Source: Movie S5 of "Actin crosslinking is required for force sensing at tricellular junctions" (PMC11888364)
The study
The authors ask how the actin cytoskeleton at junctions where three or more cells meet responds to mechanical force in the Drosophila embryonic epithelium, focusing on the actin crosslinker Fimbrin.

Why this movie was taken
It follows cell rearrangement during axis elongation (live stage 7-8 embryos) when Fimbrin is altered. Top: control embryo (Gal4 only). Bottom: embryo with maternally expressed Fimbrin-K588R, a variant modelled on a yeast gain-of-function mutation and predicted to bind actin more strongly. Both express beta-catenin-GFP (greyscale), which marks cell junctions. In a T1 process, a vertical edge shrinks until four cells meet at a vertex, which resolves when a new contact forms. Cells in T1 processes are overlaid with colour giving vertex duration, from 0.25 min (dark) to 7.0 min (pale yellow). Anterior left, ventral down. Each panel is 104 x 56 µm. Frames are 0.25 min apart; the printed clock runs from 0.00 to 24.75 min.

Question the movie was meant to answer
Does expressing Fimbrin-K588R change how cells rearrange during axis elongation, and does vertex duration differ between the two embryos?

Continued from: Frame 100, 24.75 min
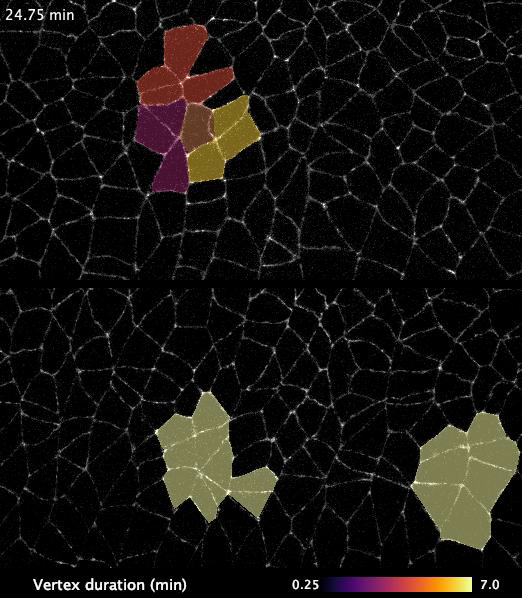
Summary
The germband epithelium elongates as cells exchange neighbours while staying joined by adherens junctions. In other studies of this tissue, myosin II shortens vertical edges until four or more cells share a vertex; the dorsal and ventral cells then form a new head-to-tail contact that separates the former anterior and posterior neighbours (PMC4775222). At 0.00 min both sheets were intact, with no T1 process marked. Both began converging within 0.50 min, so Fimbrin-K588R cells can still close edges. By 7.25 min groups at the top of the scale made up about 60% of marked cell area in the variant and 8% in the control. Variant cells then accumulated linked, long-lived groups (13.00 and 17.25 min) at compact, β-catenin-bright vertices, while control cells cleared all of theirs by 21.00 min and started new exchanges by 24.75 min. New contacts opened visibly in two slower control groups (10.75–12.25 and 19.25–21.00 min) and one brief variant group (17.25 min). Other overlay losses, notably the mass loss at 13.25 min, showed no new contact at the time. The control also lengthened more. Over-stabilised actin could slow junction remodelling, but neither actin nor tension was imaged.

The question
Yes for these two embryos, with limits. Fimbrin-K588R cells form shared vertices but hold many of them longer: ratings at the top of the scale cover about 60, 70 and 80% of marked area at 7.25, 13.00 and 17.25 min, against 8, 27 and 26% in the control, and are the only ones left at 24.75 min. The junctions agree: one mid-dorsal variant vertex stayed compact for more than 10 min. The distributions overlap, since variant cells also form brief vertices (13.00 min) and some control vertices hold. Tissue elongation, the expected outcome of exchange, was also lower in the variant. One embryo per condition, possible differences in stage or region, and an overlay time that does not equal vertex lifetime mean the movie cannot establish a general effect or its mechanism.

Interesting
First, long-lived variant vertices join into chains sharing cells (13.00, 17.25 and 24.75 min). One stalled vertex may block its neighbours, or tension may be locally high. The clustering is clear, but with so many long-lived groups it could arise by chance. Shuffling durations among vertices would test this; laser-ablating near one stalled vertex would test whether its neighbours then resolve.

Second, single cells take part in both brief and long-lived vertices, in the variant (7.50–9.25 min) and the control (13.00 and 24.75 min). Duration is probably set at each vertex. I am fairly confident of the pattern, not its cause. Imaging Fimbrin, F-actin and myosin together at each vertex could show what predicts stalling.

Third, the control lengthened along the head-to-tail axis roughly 1.9-fold and the variant 1.4-fold; after 17.25 min the rates were about 1.8% and 0.4% per min. Cells in both began about 1.7 times taller than wide and became nearly isotropic, so rounding contributed similarly and the shortfall probably lies in neighbour exchange. The difference is clear here, its cause is not: the control also slid ventrally faster at the start, hinting at a stage or position difference. Whole-germband tracking in many stage-matched embryos could separate exchange, cell shape change and drift.

